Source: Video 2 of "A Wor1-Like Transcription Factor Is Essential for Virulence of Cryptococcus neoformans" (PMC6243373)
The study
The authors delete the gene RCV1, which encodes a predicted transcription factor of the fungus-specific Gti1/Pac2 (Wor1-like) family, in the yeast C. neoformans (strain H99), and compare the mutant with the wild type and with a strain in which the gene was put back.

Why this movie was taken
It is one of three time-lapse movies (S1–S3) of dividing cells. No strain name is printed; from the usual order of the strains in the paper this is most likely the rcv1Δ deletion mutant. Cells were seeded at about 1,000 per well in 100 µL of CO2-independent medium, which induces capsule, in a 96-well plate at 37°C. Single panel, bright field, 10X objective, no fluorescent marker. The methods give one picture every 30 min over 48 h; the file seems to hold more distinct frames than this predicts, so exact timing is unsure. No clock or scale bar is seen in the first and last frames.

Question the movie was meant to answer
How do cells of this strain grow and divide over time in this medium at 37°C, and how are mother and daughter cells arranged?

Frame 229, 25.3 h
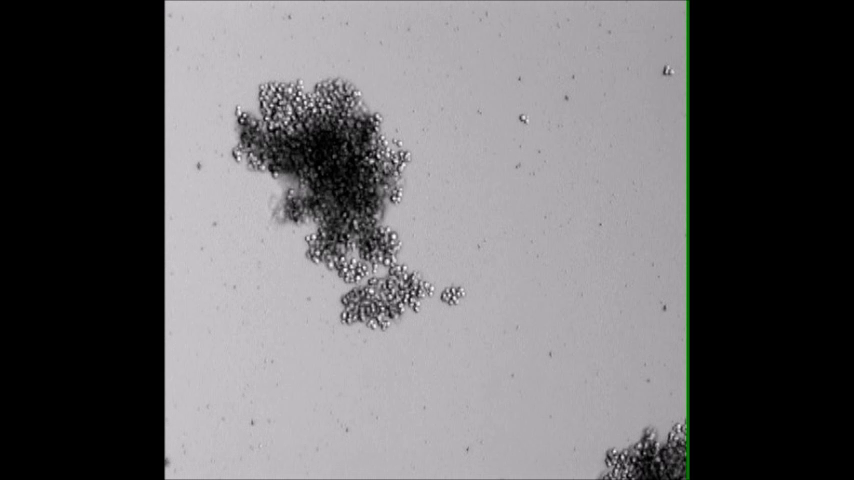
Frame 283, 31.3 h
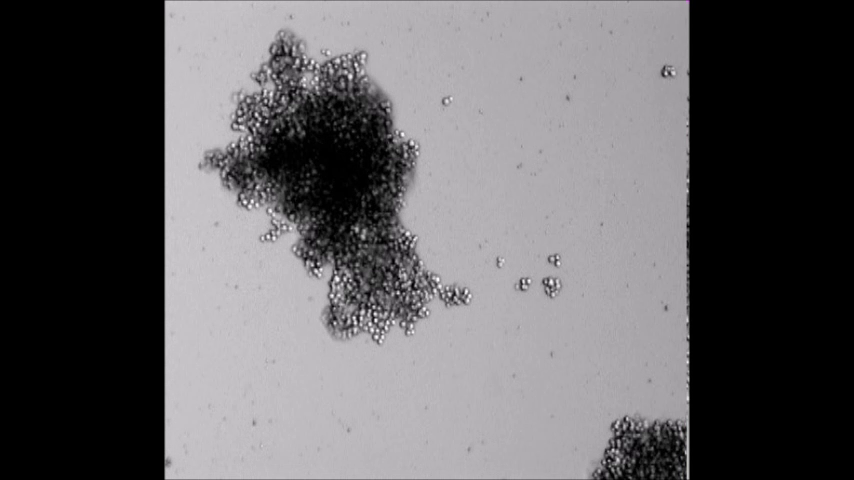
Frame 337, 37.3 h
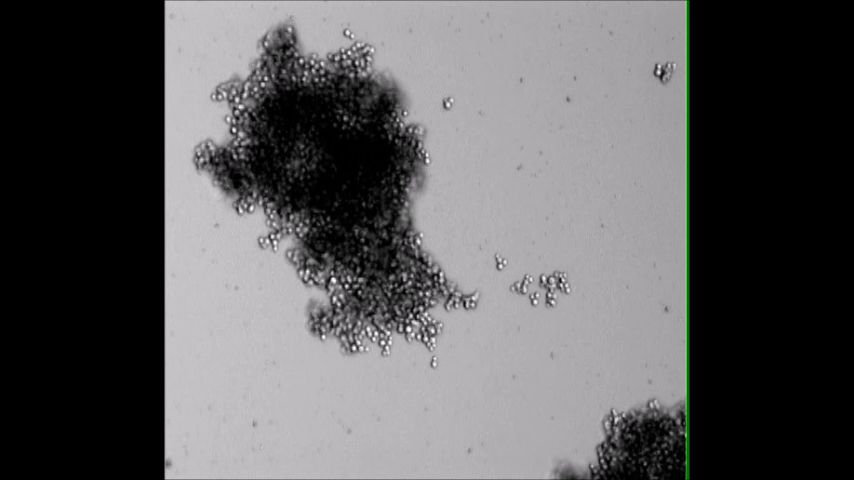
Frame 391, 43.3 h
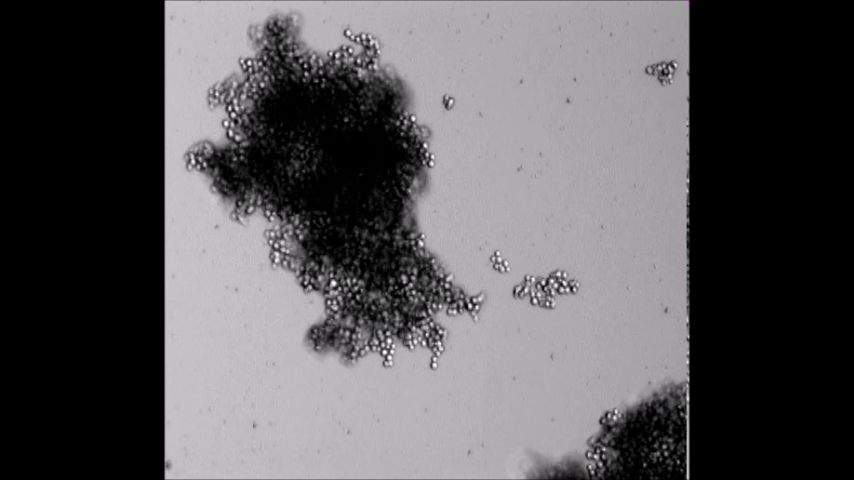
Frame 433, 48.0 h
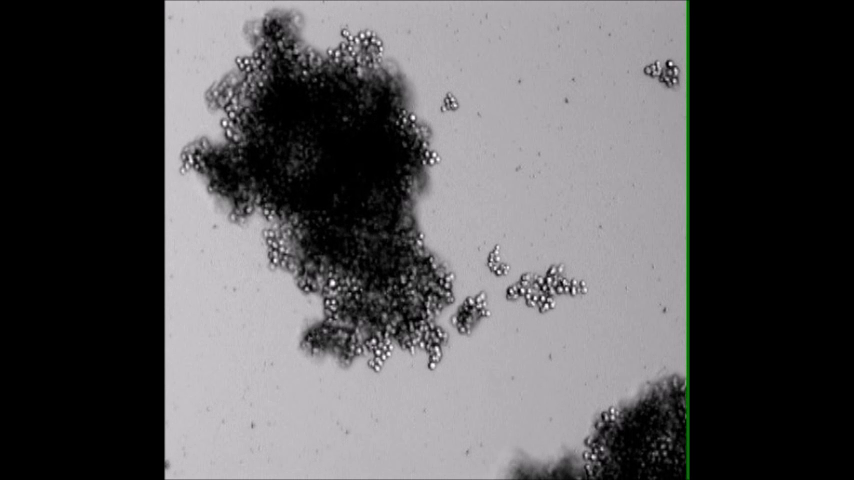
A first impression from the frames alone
Long contact between families does not become a bond, while budding-derived links hold. Seen: the satellite family touches the cluster from about 31 h, parts briefly at 33.3 h, is back by 34.3 h, and comes away as an intact group of 20 or so cells by 46.6 h. Passing packets also touch the satellite and leave at 27-30 h. Inference: a sticky wall or capsule should bind any cells that touch, so the links that hold were probably made at budding, for example an undigested septum. This movie therefore contains its own control separating adhesion from failed separation. The junction is not resolved, and some cluster cells may have left with the satellite.

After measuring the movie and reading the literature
Small yeast clump parts after long contact
In a yeast mutant whose daughter cells stay attached, one small clump lay against a big clump for many hours and then came away, but two other long contacts never parted, so the movie hints at weak surface stickiness without proving it.

The decisive tests are missing: no labelled mixing, septum stain or wall digestion, and no resolved junction. The count also narrows the headline: of three long contacts I listed between separate clumps, one parted and two lasted to the end.

Yeast can clump because surfaces stick or because daughters never finish separating. The first reader proposed that this movie separates the two, since a satellite touches a large cluster for hours and then leaves.

The event is real. A satellite of about four cells appears at 19 h, and the growing cluster closes the gap. Junction contrast rises from at most 8 to about 50 by 31 h, dips to 24 at 33.3 h, recovers, and falls to 4 by 48 h. The early 'parting' is thus a weakening, while the late release is clear and happens as one tilting body. Hours are nominal: 145 distinct images fit 48 h at 20 min or 72 h at 30 min. Five of five listed short contacts by small packets also reversed, though only about two packets are involved.

Whether the block left intact is open. Following the satellite forward by image flow puts 72-77% of it in the released piece and 9-14% in the cluster, no worse than the method's own error, yet up to a third of the released area is unassigned. Its area only doubled while free families grew three- to eightfold. Stacking, slow growth or exchange of cells would each fit.

What is seen is that contact can be reversed. What is untested is why. Clumps also shed cells, so budding-made links fail too; the satellite may have come from the cluster; no equal load acted on the two kinds of link; and groups in Video 3 also touch and part. The movie therefore argues against strong, instant stickiness, not against slow or weak adhesion.

Incomplete separation remains the best account of the clumps, mainly from the paper. Its movies were made for exactly this question; it reports release of grouped cells, clumps that resist sonication until lysis and a lower chitinase transcript. Video 2 keeps about 11 objects where Video 1 reaches 576. Still figures show clumps but no contact between families.

The nearest work is in K. lactis, where clusters held at bud scars fracture and cells adhere reversibly, shown with stains; snowflake yeast release pieces similarly. What remains new is a small description in Cryptococcus.

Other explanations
1. Slow or weak adhesion added to retained links (30%). For: 2 of 3 long contacts never part. Against: 5 of 5 short contacts reverse, 1 long one too. Untested.
2. The released block is a branch of mixed origin that broke at a budding-made link (about 25%). For: area x2 only, up to a third of the released area unassigned, 9-14% of the propagated mask in the cluster. Against: 72-77% of the mask leaves in the block and the last-10-image floor is similar.
3. Overlap in projection without touch (about 15%). For: thick, defocused clumps. Against: sustained junction contrast and joint position for about 15 nominal hours.
4. Interlocking or crowding alone holds the merged pairs. For: cells interdigitate. Untested.
5. Splice or stage shift: rejected; separation progresses over several distinct images while nearby families stay in place.

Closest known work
Nearest: PMC5465372 (opened, passages): K. lactis clusters attached at bud scars, large clusters fracture in time-lapse, and stained single cells reversibly adhere to clusters. Same: permanent links versus reversible contact. Differs: species, induced settling, and a real labelled test.
PMC6243373 (opened): same strain, question, conclusion and release of groups; no contact between families described.
PMC4309424 (opened, passages): ace2 snowflake yeast release multicellular pieces when one cell-cell link breaks; CTS1 chitinase down.
PMC9708076 (opened, passages): C. neoformans RAM mutants defective in cytokinesis form clusters of elongated cells; no contact test in passages read.
PMC10611430, PMC6742993: abstract openings only; clonal versus aggregative yeast groups.
Left as new: only the description of reversible contact between C. neoformans clumps, with 1 of 3 long contacts parting.

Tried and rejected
Gap measure failed after merger (it then reported another family), so junction contrast was used; it saturates at 58 and reads at most 8 when free. Area growth as an intactness test: against or inconclusive. Optical-flow propagation: under-follows growth in controls (covers 11-67%) and its short-run error equals the effect sought, so it cannot prove intactness. Object counts separate Video 2 from Video 1 but not the kind of bond; in crowded Video 3 counts fall from 632 to 273 by merging. Cell-by-cell tracking through the junction and the satellite's origin between f169 and f172 could not be resolved.

